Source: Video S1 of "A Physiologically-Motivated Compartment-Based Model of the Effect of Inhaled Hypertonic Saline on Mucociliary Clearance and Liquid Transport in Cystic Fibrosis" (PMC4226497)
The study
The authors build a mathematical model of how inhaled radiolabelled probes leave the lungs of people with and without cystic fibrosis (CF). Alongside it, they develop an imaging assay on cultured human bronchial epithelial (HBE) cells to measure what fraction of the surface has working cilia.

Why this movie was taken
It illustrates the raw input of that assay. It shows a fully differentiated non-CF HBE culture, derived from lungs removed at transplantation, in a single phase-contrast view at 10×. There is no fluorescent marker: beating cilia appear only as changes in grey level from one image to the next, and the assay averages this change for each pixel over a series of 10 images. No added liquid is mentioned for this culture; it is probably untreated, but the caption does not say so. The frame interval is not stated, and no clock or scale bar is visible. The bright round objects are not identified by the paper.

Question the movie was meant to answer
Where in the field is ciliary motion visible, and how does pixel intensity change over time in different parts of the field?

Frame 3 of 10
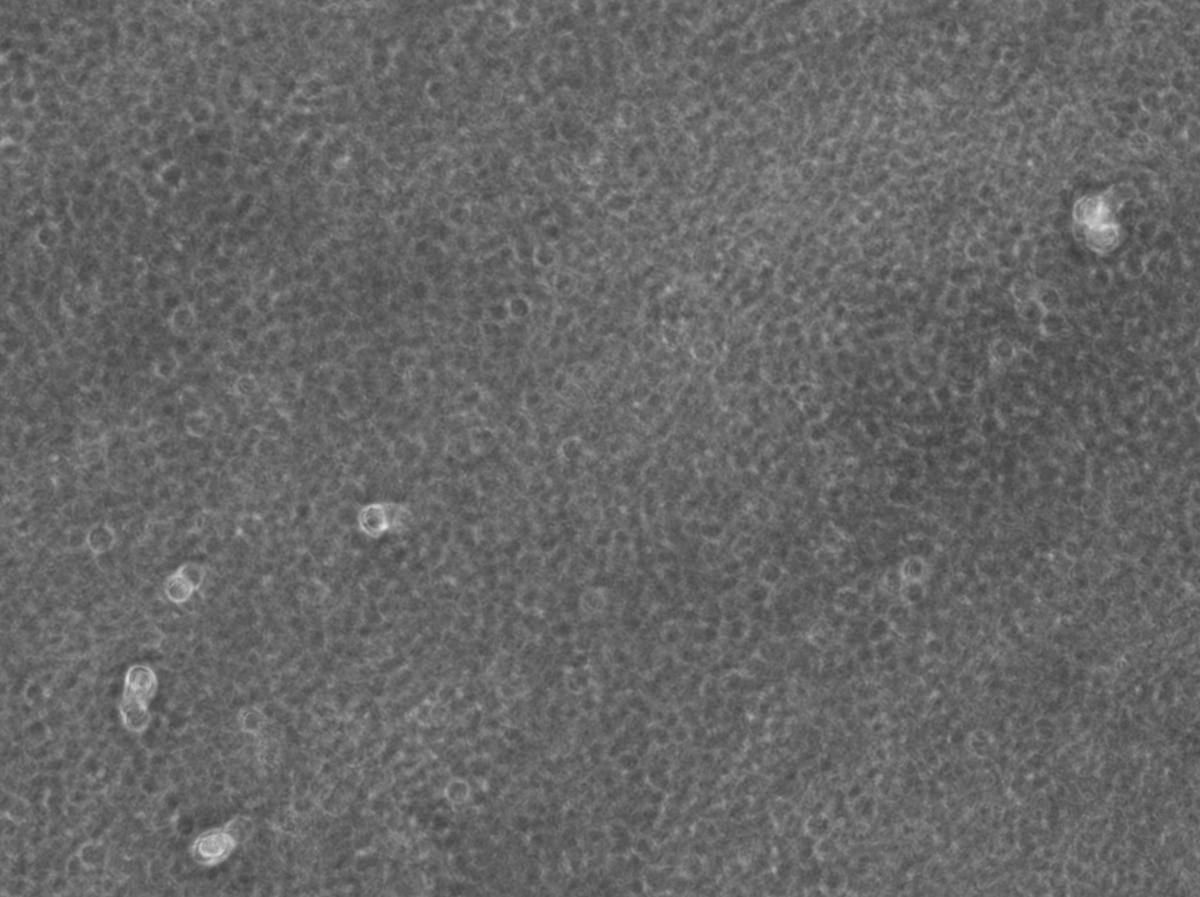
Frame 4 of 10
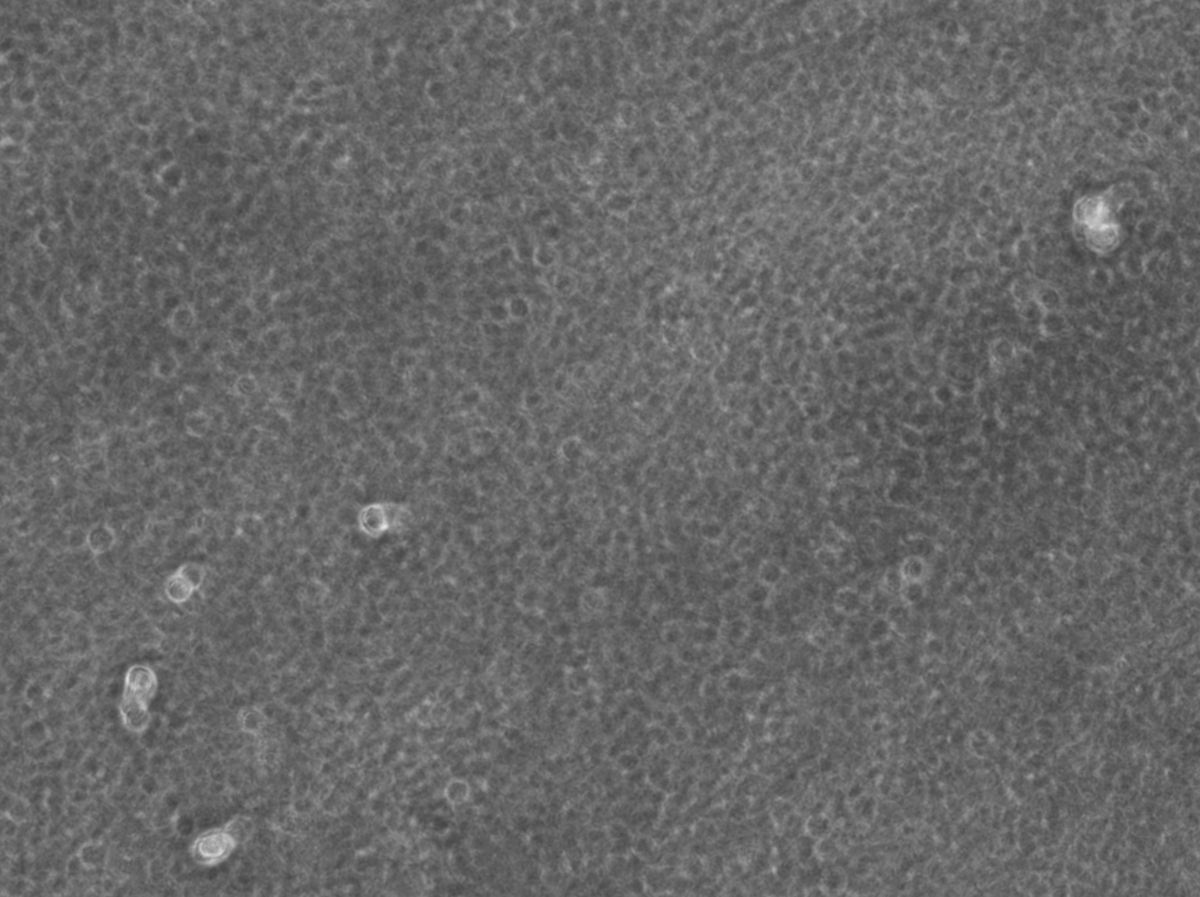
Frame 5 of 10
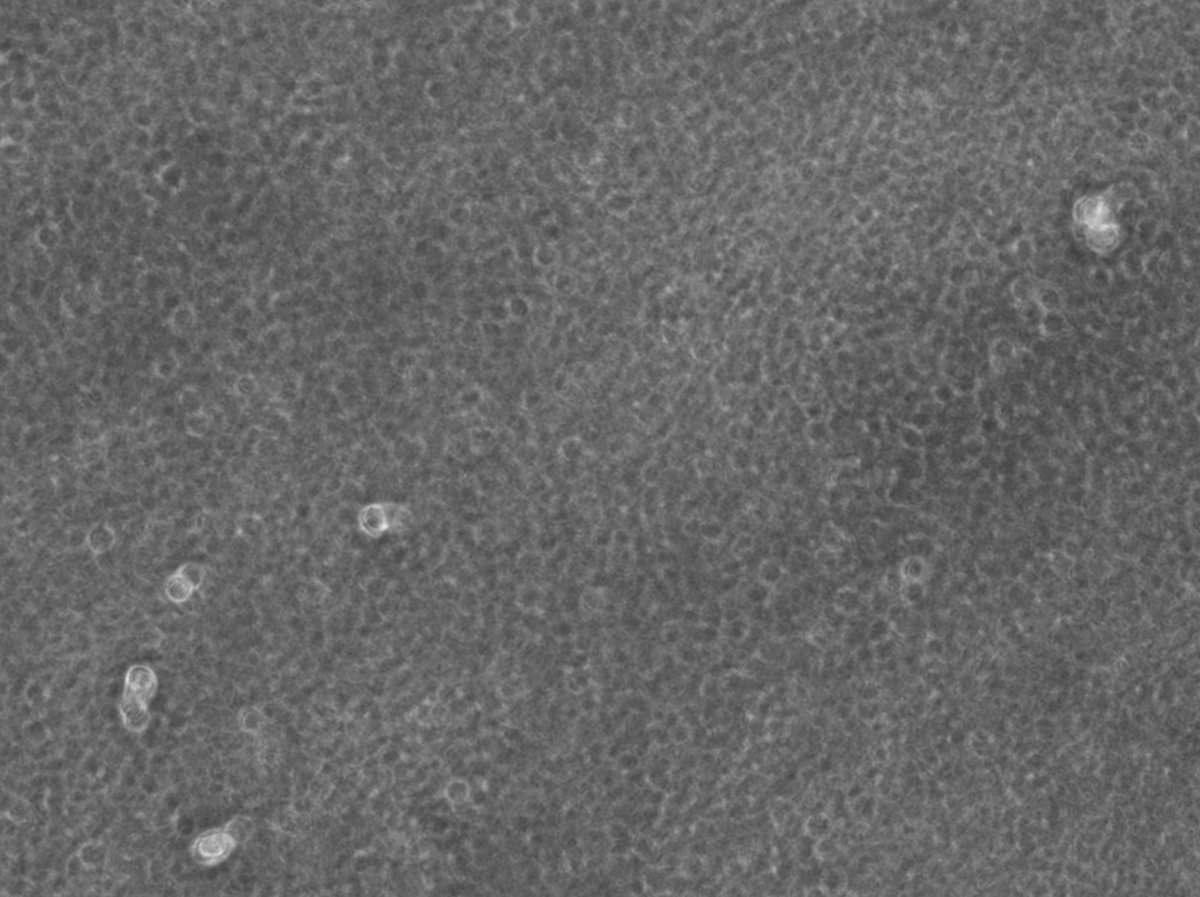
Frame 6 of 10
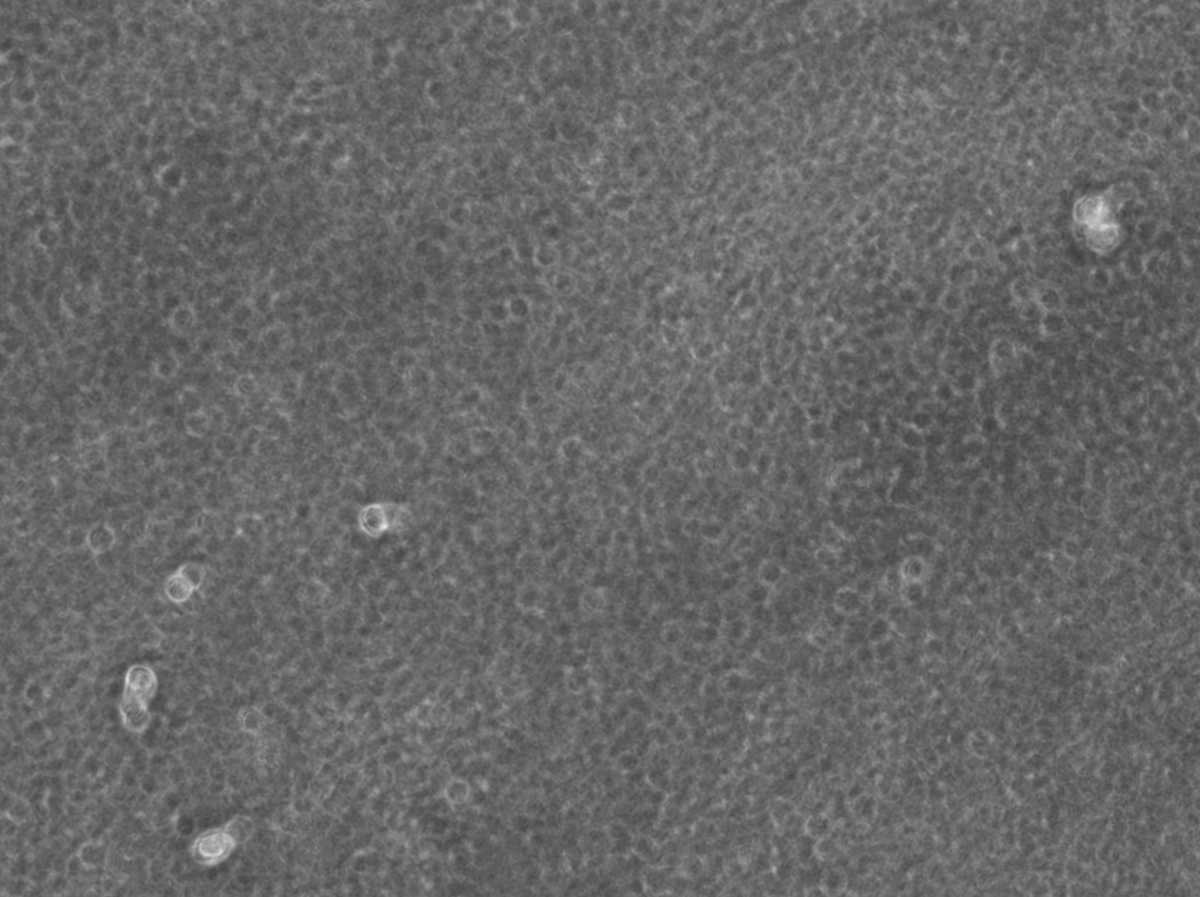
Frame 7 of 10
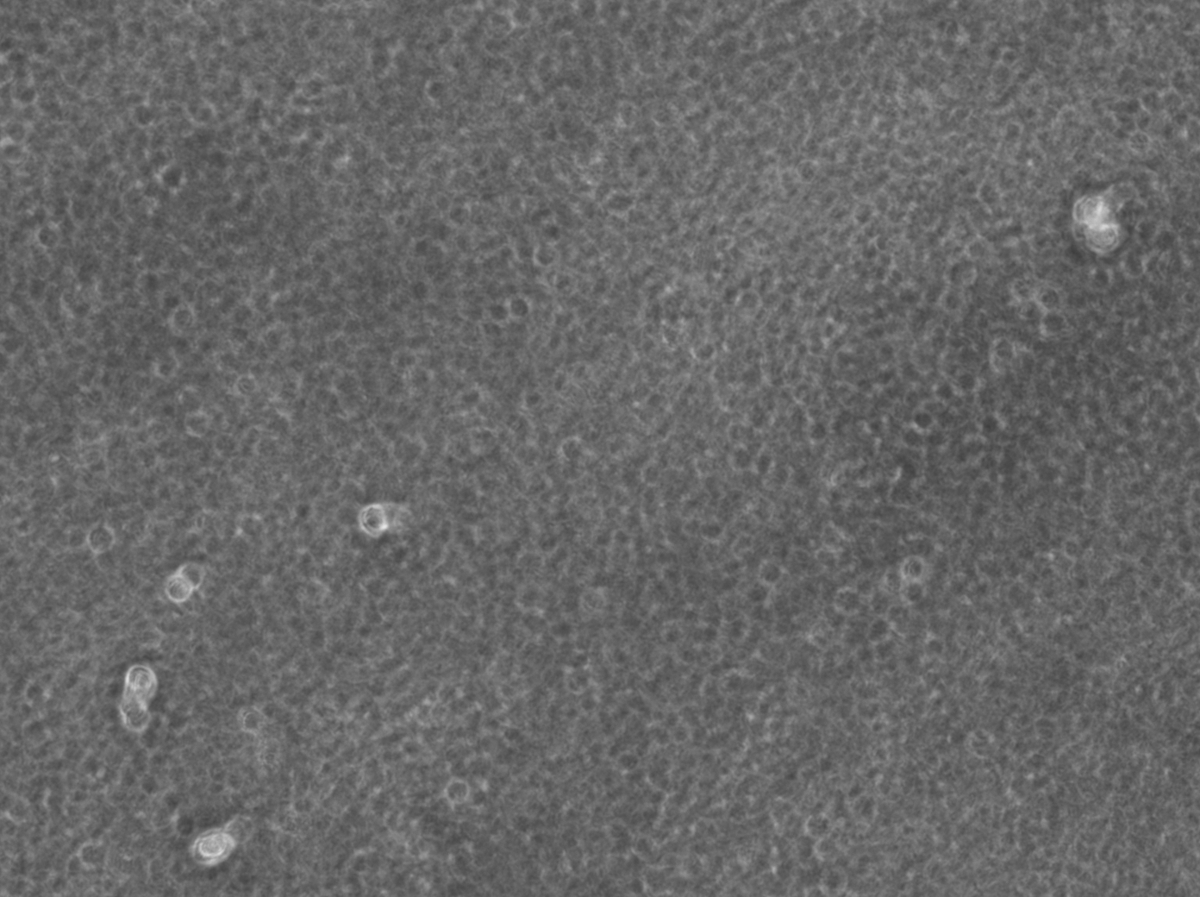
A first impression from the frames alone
Grey-level change is slow one-way drift, without the flicker expected of beating cilia. Seen: in the moving zones images differ more the farther apart they are, the pattern does not return, and no independent flicker stands out between successive images. Known: cilia beating several times a second, sampled at arbitrary phases, should scramble brightness at once and keep the difference roughly constant with image separation. Inference: the assay's per-pixel change may here report carried mucus or liquid more than the strokes themselves. Its value would then depend on flow speed, texture contrast and series length as well as on ciliated area. Long exposure or compression could also have erased the flicker.

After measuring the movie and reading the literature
Mucus-like swirls drift, but fast flicker remains
In this single airway-cell movie three patches of mucus-like material circle steadily, but a separate fast flicker, of the kind slowly sampled cilia could give, is measurable over much of the rest of the field and in the nearly still centres of the swirls, so the claim that flicker is missing does not hold; whether the flicker is cilia is untested.

What cannot be tested comes first. There is one field, nine distinct images, no clock, stain, wash or stopped-cilia control, and no second movie. The claims below concern this field only.

The reader saw one-way drift without flicker. The drift is real in 3 of 3 swirls. Squared change grows about fivefold from one image's separation to eight in the largest, and texture circles a fixed centre by additive steps with almost no radial motion, two swirls one way and one the other, at a roughly even angular rate in the big one. Stage drift and lighting do not explain it. Such 'mucus hurricanes' are familiar in these cultures; that the moving layer is mucus is inferred.

The missing flicker is not missing. Outside the swirls, change is full-sized between neighbouring images and does not grow. Of 200 patches chosen on early images, 195 were still active in later ones and 180 alternated with negative correlation; the pooled order was among the lowest 2 of 120. The map repeats and ignores static contrast; 5 of 5 bright static objects show only background levels. About 65% of the area outside the swirls exceeds that background and 35% does not. Slowly sampled beating is the natural cause, but is inferred.

Inside the swirls the evidence is weaker. All 3 nearly still centres carry 3 to 6 times the fast power of quiet areas, with almost no modelled leakage from drift. Yet only 1 of 3 stands out against ordinary surrounding discs, and none shows a clearly negative correlation. Mucus rocking with the stroke, described for these cultures, could give the same signal.

For the assay, swirls cover 16% of the field and hold 35% of pixels above this field's mean threshold. One estimate leaves 60-75% of outer-swirl change to transport, which I take as about a quarter of the score; another, which overstates flicker, removes only 11% and moves the active area from 37.3 to 34.5%. Transport is thus a minority part here. The balance depends on image interval: swirl change rises from 2.9 to 5.9 grey levels between separations 1 and 6, outside it stays at 1.4. The authors pooled 12 cultures for their threshold; I could not.

The paper reports the hurricanes and calls them ciliary motion; I found no separation of the two. Figure S2, showing this field, was unavailable. Recent work already records transport and beating separately. Only this movie's decomposition is new; what added liquid changes is untested.

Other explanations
(a) Only transport, no visible beating (the reader's reading): against, the non-growing, negatively correlated change outside swirls; 4%. (b) Flicker is shot noise, vibration or compression: against, quiet static objects despite strong edges, no link to gradients, r = 0.78 repeat, no 8-px pattern; the original codec could not be inspected; 4%. (c) Growth is stage drift or lighting: against, registration shift at most 0.08 px, brightness change 1 in 103, opposite rotations in one frame; but quiet areas do rise slightly, 2.08 to 2.45, so a small global drift exists; <1% as the main cause. (d) The swirl is an aliased travelling wave of beating, not material: displacement is additive and texture stays correlated 0.34-0.40 after 3 images; cannot be fully excluded without a frame interval; 5%. (e) Fast change inside swirls is mucus rocking with the stroke, or uneven flow, not cilia seen directly: mucus reversing in each stroke is described in PMC4975472. Not excluded anywhere in the swirls; about 30% for the centres, higher for the rims.

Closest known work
Nearest: PMC13672628 (opened). Same: airway cultures show a few rotating mucus droplets with mucus-poor areas between, and it records transport and beating separately, taking beating features only from mucus-poor regions. Differs: high-speed reflection imaging, no image-change area score. PMC4975472 (opened): same, names 'mucus hurricanes', either rotation sense, near-linear speed with radius, mucus moving back and forth in each stroke; differs, flow model. PMC7242329 (opened): same, swirls in both senses over circularly ordered cilia; differs, simulation. PMC10394421 (opened): beating-area map from frequency spectra with debris flagging; differs, no swirl decomposition. PMC9178357 (opened): low frame rates impair beat-frequency measurement; bears on sampling only. PMC12193728 (opened): 10x phase-contrast active area at 300 images per second, circular transport noted; confound not tested. Left as new: only the decomposition of this one movie's score.

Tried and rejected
Stage drift, lighting, block artefacts and duplicates as causes: one duplicate found; it scales the score by 8/9 without changing the map. The ring-by-ring static-plus-rotating fit left residuals that still grew in the outer rings, so it could not test flicker there. The drift surrogate in a check was under-scaled and was rescaled in a check, by up to 25-fold in the bottom centre, so its leakage figures are approximate. My earlier statement of a two- to fourfold inflation at the rims is withdrawn: it rested on squared change, and the direct estimate in grey levels is about 1.3-fold across the swirls. The 5,000-shuffle result shared images with patch selection and is replaced by the weaker held-out p = 0.017.

